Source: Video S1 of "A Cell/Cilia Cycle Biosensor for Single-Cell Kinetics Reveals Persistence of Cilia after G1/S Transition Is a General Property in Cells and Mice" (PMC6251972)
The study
The authors build a single-construct fluorescent biosensor, Arl13bCerulean-Fucci2a, that labels cilia and cell cycle stage together, and use it for live imaging in cultured cells and mice.

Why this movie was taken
It is part of the first characterisation of the biosensor, in a stable mouse NIH 3T3 fibroblast line carrying one copy of it. The cells are unsynchronised, with no drug treatment mentioned. ARL13B-Cerulean (apparently cyan) labels primary cilia; mCherry-hCdt1(30/120) (apparently magenta) marks nuclei in G1; mVenus-hGem(1/110) (apparently yellow) marks nuclei in S/G2/M. The colour assignment is inferred from the frames. Left panel: a wide field, scale bar 100 µm. Right panel: a closer view in which a single cell is followed, scale bar 50 µm; arrows are the authors' marks for followed cells. Live confocal imaging, one frame every 20 min. Both printed clocks start at 00:40 hr; in the last frame the left reads 40:00 hr and the right 34:20 hr, so the right panel appears to stop earlier.

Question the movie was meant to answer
In cycling cells, when are cilia present or absent relative to cell cycle stage and cell division?

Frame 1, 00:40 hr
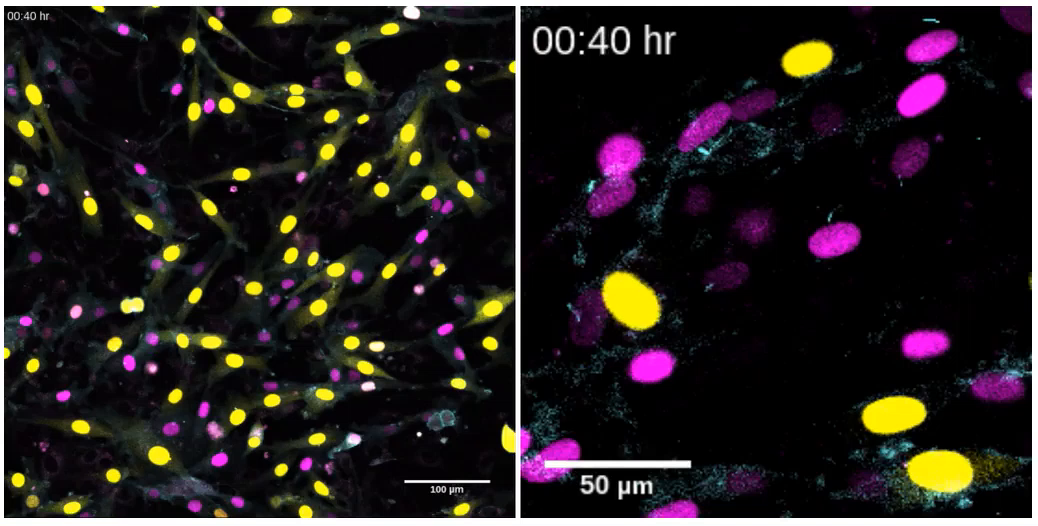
These are cycling mouse fibroblasts, in which a single centriole pair has to serve two structures. In G1 or quiescence the mother centriole docks at the membrane as a basal body and grows a primary cilium; in mitosis the centrioles sit at the spindle poles, so the cilium is normally dismantled or shed beforehand. ARL13B, a lipid-anchored GTPase, is concentrated in the ciliary membrane and reports the cilium. The hCdt1 fragment builds up in G1 and is destroyed after S phase begins through SCF-Skp2; the hGem fragment builds up from S phase and is destroyed by APC/C from late mitosis through G1. Following both in one cell can show whether cilia are lost at S-phase entry or only near division, and when daughters regrow them.

The population is unsynchronised: hGem-positive nuclei are prominent in the wide field, mixed with hCdt1-positive ones, while G1 nuclei dominate the closer view. There, short ARL13B rods lie beside several G1 nuclei, whereas fainter ARL13B speckle traces cell bodies, probably reporter in other membranes. hCdt1 levels vary, probably with time spent in G1, though focus also contributes. The S/G2/M nuclei are mostly larger, consistent with growth and DNA replication; I see no clear rod beside them, but one focal view cannot exclude cilia.

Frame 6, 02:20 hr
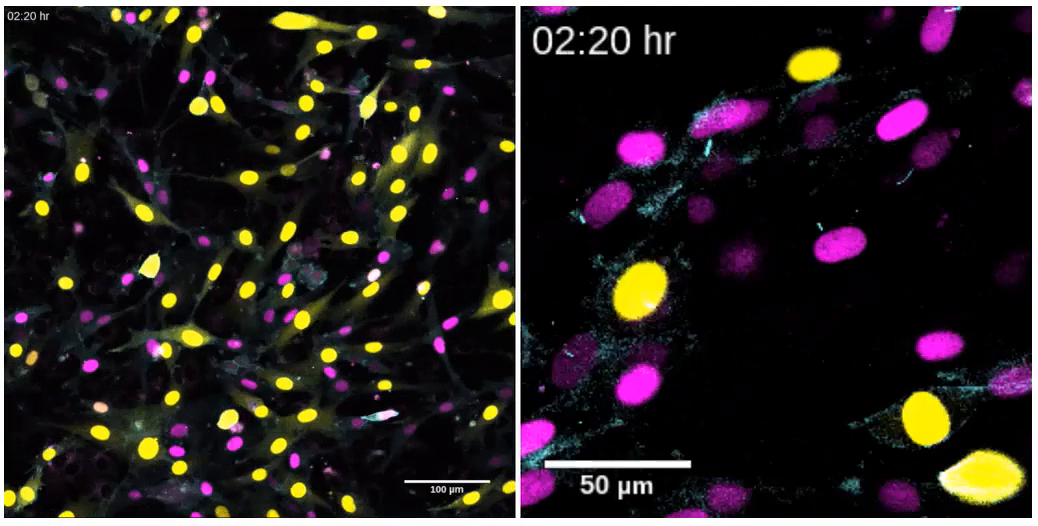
Cells in this population are going through mitosis, and the closer view catches one at entry. The lowest hGem-positive cell holds the reporter mainly in its nucleus until 01:40; by 02:00 the reporter fills the whole elongated cell, which then shortens and thickens by 02:20. Loss of the nuclear boundary within one 20-min step fits nuclear envelope breakdown, with the cell body drawing in as it begins to round up. I see no clear ARL13B rod on this cell before or after breakdown, though one focal view amid its surface ARL13B could miss one, so the timing of cilium loss remains open.

In the wide field, other cells fill with hGem and round up, and some give dim pairs outlined by ARL13B, consistent with APC/C destroying hGem at mitotic exit.

Several G1 cells keep their cilia, which shift and pivot. A bright ARL13B rod now overlies another hGem-positive nucleus, possibly an S/G2 cilium, though it first lay over a dim hCdt1-positive neighbour, so its owner is uncertain.

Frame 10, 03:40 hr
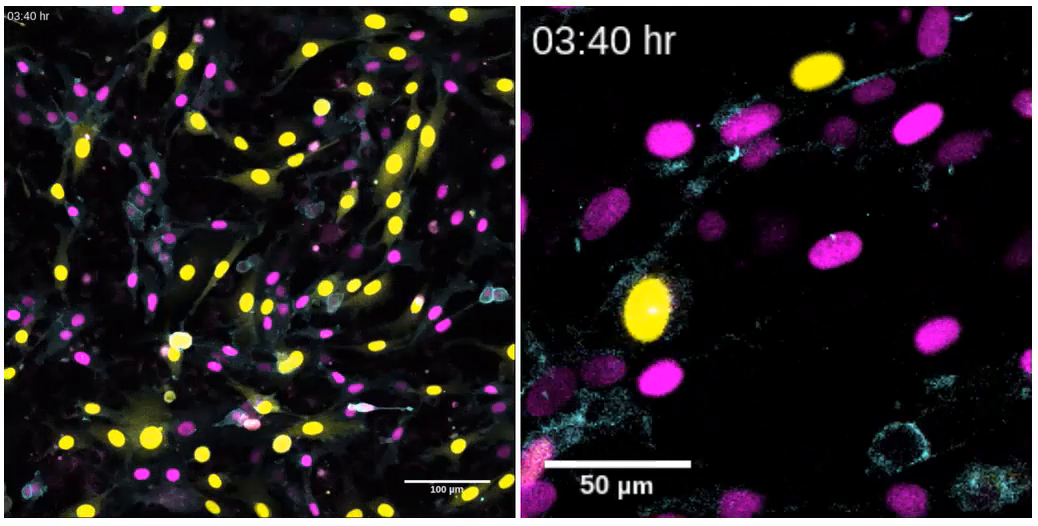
A second cell in the closer view runs through nearly all of mitosis. Its hGem is nuclear at 02:20, fills a spindle-shaped cell at 02:40 and a sphere at 03:00; by 03:20 two ARL13B-outlined daughters abut, with no visible hGem. Nuclear envelope breakdown to division thus took under an hour, and the reporter's collapse within one 20-min step fits APC/C-driven degradation at mitotic exit. The lowest cell, which entered earlier, keeps hGem until 03:20 and loses it by 03:40.

The new daughters show neither marker, presumably because hCdt1 has yet to accumulate. Their ARL13B lies along the cell surface, seen edge-on in rounded cells, with no rod, so I see no sign yet of cilium regrowth. No clear rod marked the mother shortly before breakdown either, though one focal plane could miss it.

The bright ARL13B spot stays with the remaining left-hand hGem-positive nucleus as it shifts and turns. A faint hCdt1 rim at that nucleus's edge suggests that the neighbour over which the rod first lay is still underneath, so the cilium may belong to the neighbour rather than to the S/G2 cell.

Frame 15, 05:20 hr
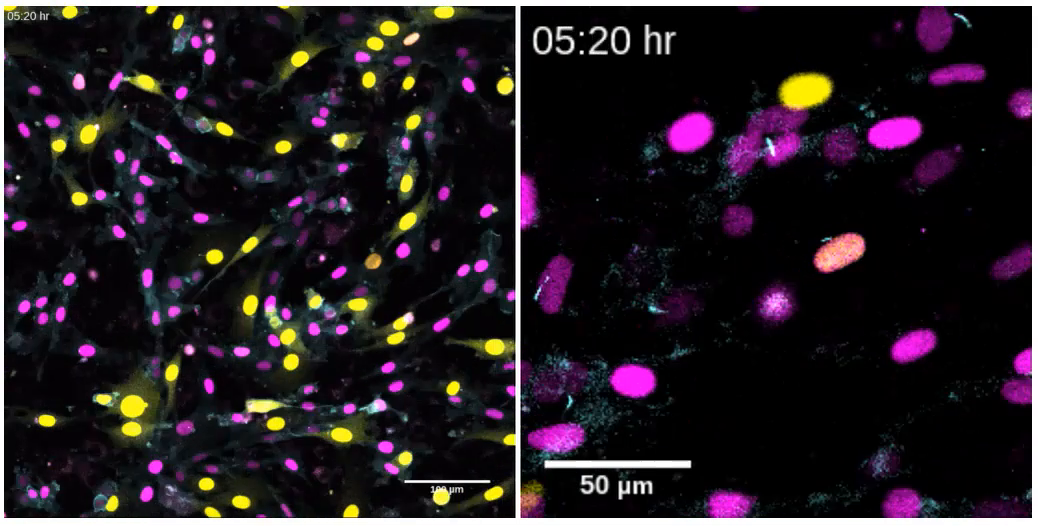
The central cell of the closer view is crossing from G1 into S phase while an ARL13B-positive cilium stays beside its nucleus. The nucleus carries almost only hCdt1 until 04:00, then takes on hGem from about 04:20 and is clearly double-positive by 05:20, as expected when APC/C-Cdh1 shuts off and hGem accumulates before hCdt1 is fully degraded. The short rod persists throughout, pivoting toward the nuclear edge and looking thinner at the end, so cilium loss is not tied to hGem onset here; thinning could be resorption or tilt. Similar double-positive nuclei appear in the wide field.

The left-hand hGem cell swells and rounds at 04:20, retains only dim traces at 04:40 and none by 05:00, so it has probably exited mitosis. The ARL13B spot survives beside the dim hCdt1 nucleus uncovered there. I now lean toward that being the overlapping neighbour's cilium, since new daughters lacked hCdt1 this early; a remnant inherited through mitosis remains possible.

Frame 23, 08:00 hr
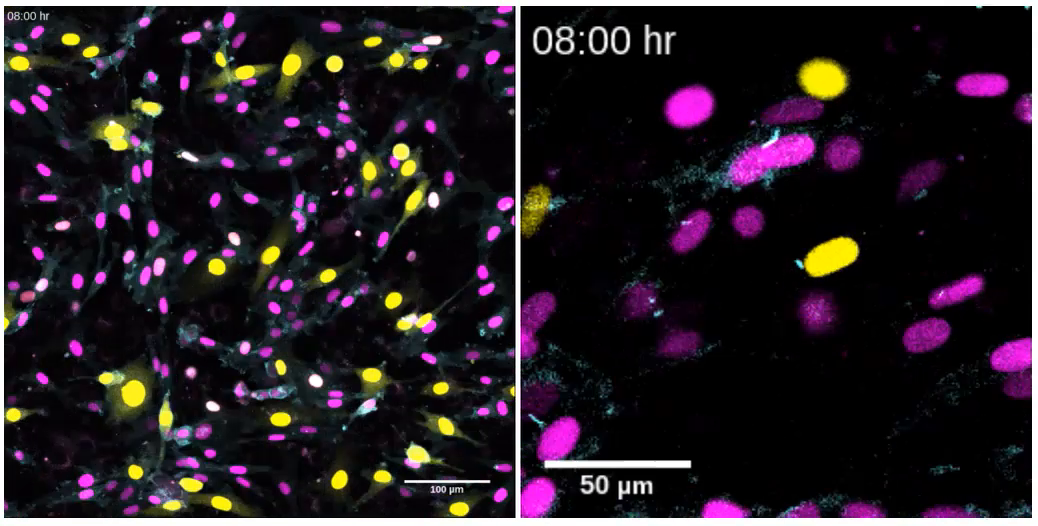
The central cell has completed the reporter switch into S phase and kept its cilium. Its nucleus is still double-positive at 05:40, mostly hGem by 06:20, and shows no visible hCdt1 from about 07:00, as expected if SCF-Skp2 keeps destroying hCdt1 after hGem stabilises. The ARL13B rod, about 4 µm long in projection, moves from the nucleus's upper edge to its left end, staying compact and clear. The earlier thinning was therefore probably tilt rather than progressive resorption, and the mother centriole probably still serves as a basal body several hours after hGem onset. A cell at the left edge makes a similar hCdt1-to-hGem switch, taking roughly an hour or more.

Where the left-hand cell divided, a second dim hCdt1 nucleus emerges from about 06:20, well over an hour after hGem was lost, so it is probably a daughter entering G1. The older neighbour's nucleus moves away, while two small ARL13B pieces, separate from about 05:40, stay near the new nucleus. They could be the neighbour's cilium plus a new one, or an inherited or shed remnant.

Among the upper G1 cells, the brighter rod stays with one of two adjacent hCdt1 nuclei as the other moves away. That nucleus gains hCdt1 and the rod looks longer and curved, consistent with growth or reorientation.

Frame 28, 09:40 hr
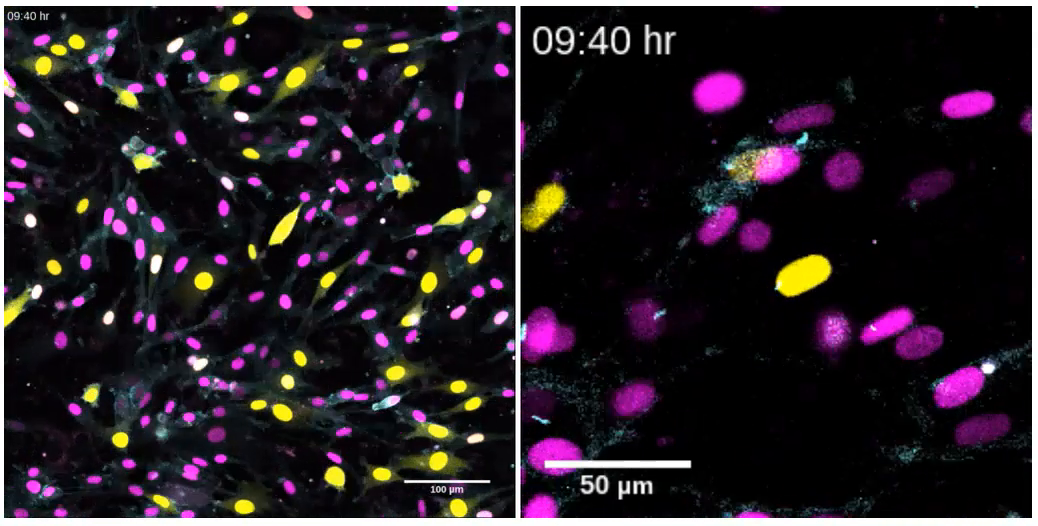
The central cell stays in S/G2 and still carries ARL13B at its left end. The rod extends clearly from the nucleus at 08:00 and shrinks to a small spot against its tip by 09:00–09:20, but is again a bar of about 3.5 µm overlapping the tip at 09:40. That recovery favours the cilium turning end-on over early shortening before mitosis.

Among the overlapping nuclei above, hGem first appears at about 08:20–08:40 on the side nearest the long rod. An hGem-rich nucleus emerges on the opposite side by 09:40, probably because the two nuclei slid past each other while one cell entered S phase. A small ARL13B mark travels at that nucleus's far end from about 09:00, perhaps its own cilium. The long rod stays behind, between two hCdt1 nuclei, favouring a G1 owner.

Mitoses continue: a large wide-field cell fills with hGem, rounds up by 08:40, and becomes an hGem-negative, ARL13B-outlined pair by 09:20. The uppermost close-up cell becomes dim and diffuse at 08:20, then disappears, probably dividing, though no daughters are resolved.

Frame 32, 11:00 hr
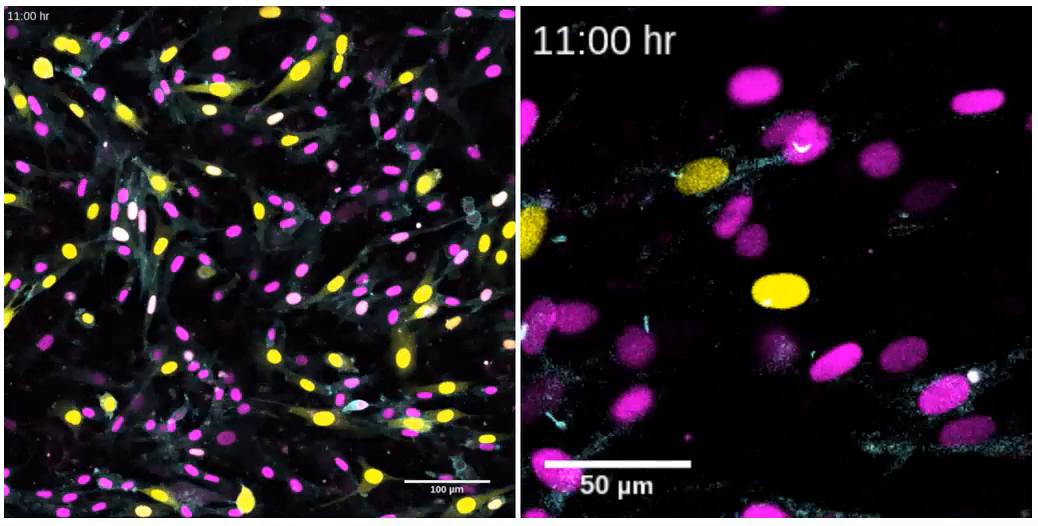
The central cell still has its cilium more than six hours after hGem first appeared. Its ARL13B rod projects beyond the left end of the nucleus at 10:20, then lies across the nucleus as a bar nearly 5 µm long at 10:40 and a smaller spot at 11:00. The tip spot at 09:20 was therefore probably tilt or overlap rather than steady resorption, and the latest shrinkage could be the same.

A second S-phase cell probably keeps a cilium too. The hGem nucleus above slides clear of its G1 neighbour, with a small ARL13B projection staying on its far end. The brighter, curved rod remains with two hCdt1 nuclei that now slide over one another, so its owner is a G1 cell, although which of the two is unclear. Separate rods following separate nuclei suggest that S-phase entry does not itself force cilium loss.

In the wide field, a rounded hGem cell near the right edge at 10:20 dims by 10:40 and is an hGem-negative, ARL13B-outlined pair at 11:00, again consistent with rapid APC/C-driven destruction at mitotic exit.

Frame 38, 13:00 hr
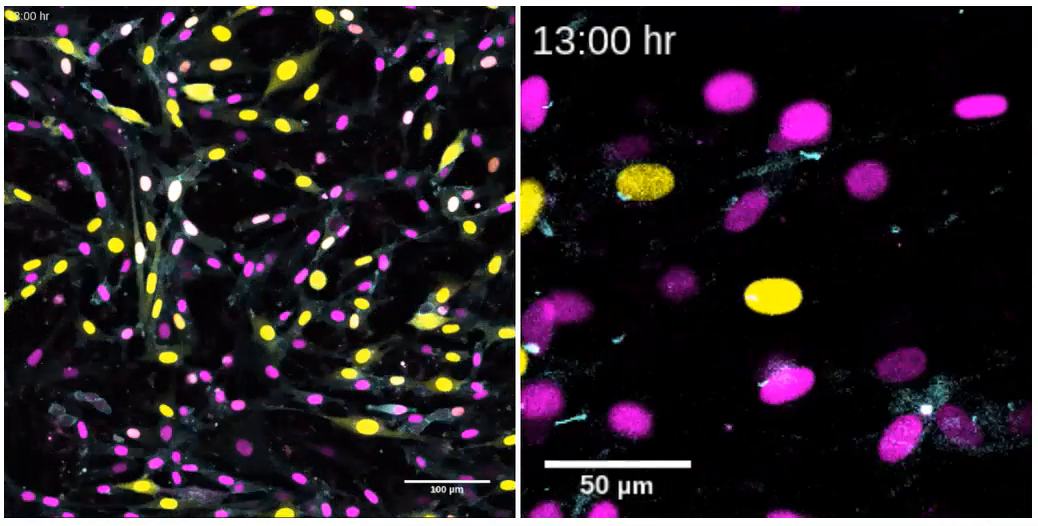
The central cell is still in S/G2 and still ciliated about eight and a half hours after hGem first appeared. Its nucleus stays smooth, oval and sharply bounded, with no leakage of hGem into the cytoplasm, so the envelope is intact and mitosis has not begun. The ARL13B signal overlying the nucleus's left half holds a projected length of about 4 µm from 11:20 to 13:00, no shorter than in early S phase. The smaller spot at 11:00 was therefore more likely tilt or overlap than resorption.

The upper hGem cell strengthens the case for a second S/G2 cilium: compact ARL13B stays at the nucleus's far end as both move away. The bright rod shifts off the two overlapping G1 nuclei but remains beside them, probably as its basal body repositions within one of those cells.

Division proceeds elsewhere: a rounded hGem cell low in the wide field at 12:20 becomes an ARL13B-outlined, hGem-negative pair by 12:40, again fitting rapid degradation at mitotic exit.

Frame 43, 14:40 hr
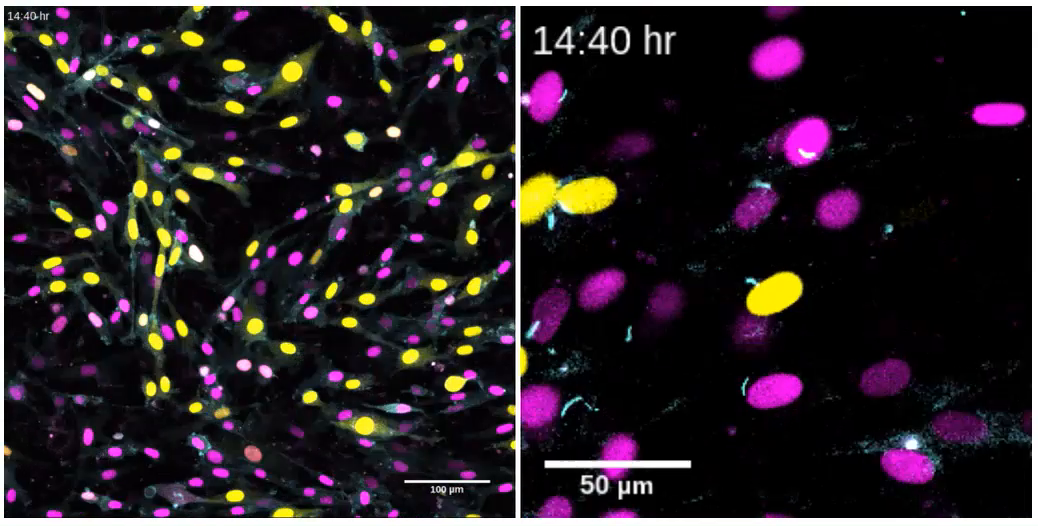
The central cell still has a substantial cilium more than ten hours after hGem first appeared. Its ARL13B signal lengthens into a bar across the nucleus by 13:40, reaches the upper edge at 14:00, then projects clear of it as a curved rod by 14:40. Reappearing so quickly favours reorientation over regrowth, so the earlier spots were mainly tilt or overlap. At about 5 µm in projection, against about 3.5–4 µm when it stood clear near 08:00, the cilium may even be growing during S/G2. hGem stays confined to the nucleus, so the cell remains in interphase; the basal body is probably still docked and its release delayed until near mitosis.

The upper S/G2 cell gains hGem, consistent with continued APC/C-Cdh1 inactivity, though focus may contribute. Its ARL13B stays along the nucleus's lower edge, while the hGem cell it approaches at the left has its own rod trailing below, separate before the nuclei meet. This favours a cilium in each of two S/G2 cells. The long G1 rod again overlies its pair of overlapping hCdt1 nuclei.

In the wide field, two rounded hGem cells at 13:20 dim by 13:40 into ARL13B-outlined daughters, fitting mitotic exit.

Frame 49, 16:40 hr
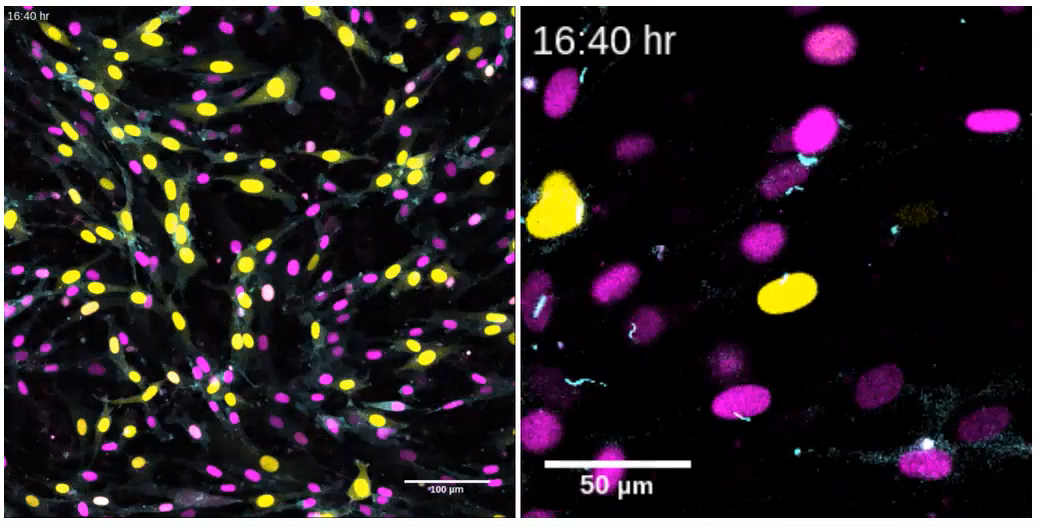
The central cell is still in S/G2, and still ciliated, more than twelve hours after hGem first appeared. Its nucleus remains smooth with hGem confined inside, so the envelope is intact. The ARL13B rod stands clear of the nucleus until about 15:40, swings along its edge, and partly overlies it by 16:40. It still spans about 4.5–5 µm in projection, so this is reorientation with no sign yet of pre-mitotic resorption.

The two hGem nuclei at the left now overlap but keep two separate ARL13B rods, on opposite sides by 16:20. That strengthens the case that S/G2 cells commonly keep cilia, though which rod belongs to which nucleus is hard to follow through the crossing.

The uppermost G1 nucleus gains hGem by 16:40, so it is probably entering S phase. G1 cilia bend and sweep around their nuclei without consistent shortening.

In the wide field, an hGem-filled cell at 15:00–15:20 dims and rounds by 15:40, then loses hGem, fitting mitotic exit.

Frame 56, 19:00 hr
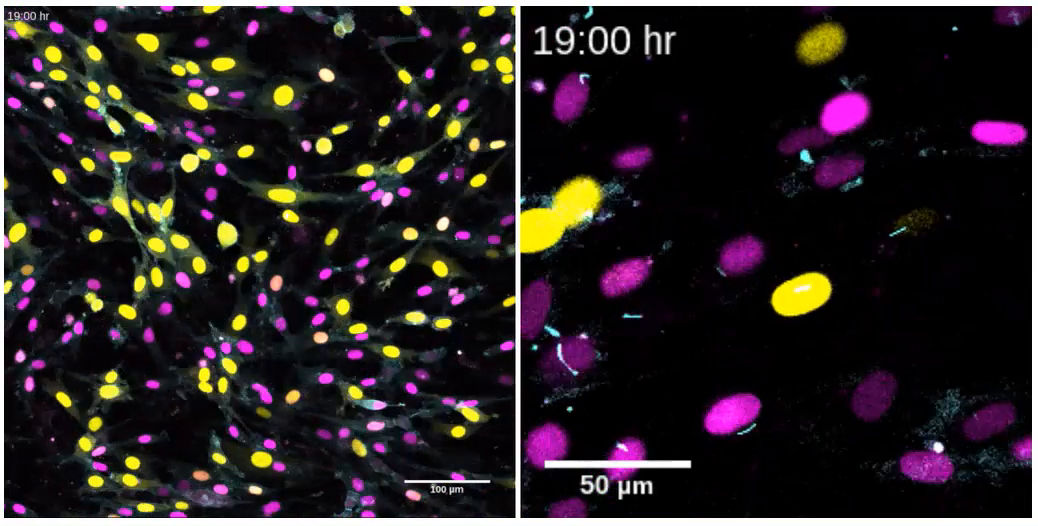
The central cell is still in S/G2 about fourteen and a half hours after hGem first appeared, and its cilium has not been dismantled. ARL13B remains a bar of about 5–6 µm over the smooth, hGem-filled nucleus, so resorption is not apparent. The nuclear profile is about a third larger than at 07:00, consistent with growth and DNA replication. A dim hGem cell to its right gives cleaner evidence: ARL13B extends from a compact spot into a thin rod beside a fairly isolated nucleus, probably an S/G2 cilium swinging into view.

The hCdt1-rich nucleus above moves off the dim G1 nucleus it overlay. The long rod stays with the dim nucleus, its more likely owner, and a thinner mark leaves with the hCdt1-rich one.

The uppermost cell completes its switch into S phase, hCdt1 fading until hGem dominates by about 18:20, consistent with SCF-Skp2 destroying hCdt1. No rod is resolved there. The left hGem pair separates at first, but speckled ARL13B around the right nucleus makes its rod harder to identify.

A rounded wide-field hGem cell at 18:40 becomes an ARL13B-outlined, hGem-negative pair by 19:00, while another cell swells with hGem, probably just entering mitosis.

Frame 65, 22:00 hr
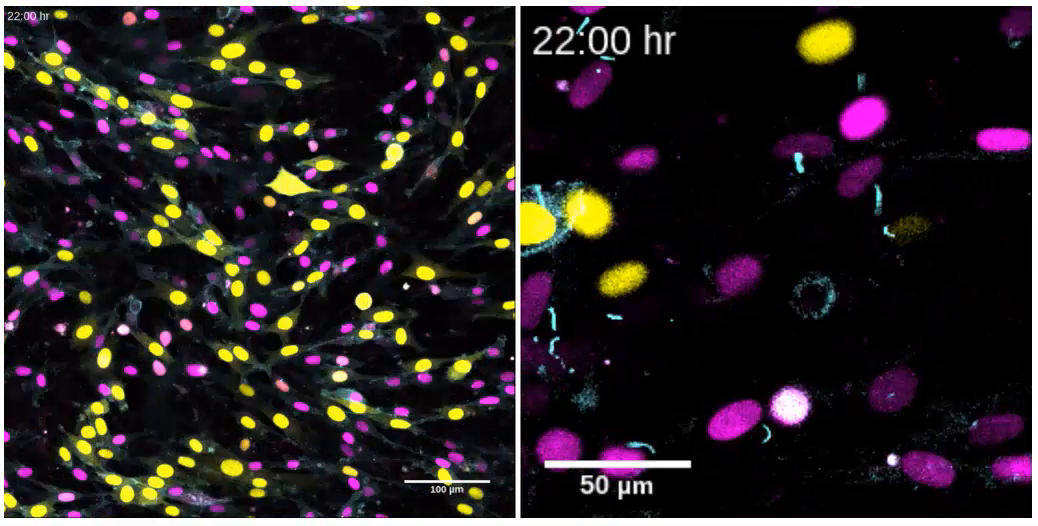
The central cell finally divides, and ARL13B remains over its nucleus until the last interphase frame. It is still a bar of about 5 µm at 20:00–20:20 and only becomes a round spot of about 3 µm at 20:40. hGem then fills a spindle-shaped cell at 21:00, so the nuclear envelope has broken down about sixteen and a half hours after hGem appeared. The compact ARL13B signal is gone from then on, although the same bright hGem had not hidden it 20 min earlier. The cilium is therefore lost, or has left the focal plane, close to mitotic entry, probably freeing the centrioles for the spindle poles; whether the last spot is brief resorption or tilt is unclear.

By 21:20 the cell is two-lobed and dimmer, with hGem-poor bands flanking a brighter middle, as expected in anaphase if chromosomes exclude the reporter. By 21:40 hGem is gone, fitting APC/C-driven destruction, and an ARL13B line bounds one outlined rounded cell, probably along its contact with its sister.

Both left hGem nuclei again carry ARL13B rods, most clearly at 21:00–21:20; ARL13B then outlines the leftmost cell, whose rod still projects at 22:00. A G1 nucleus nearby switches from hCdt1 to hGem between about 19:00 and 20:40. In the wide field, hGem fills a large angular cell at 22:00, probably another nuclear envelope breakdown.

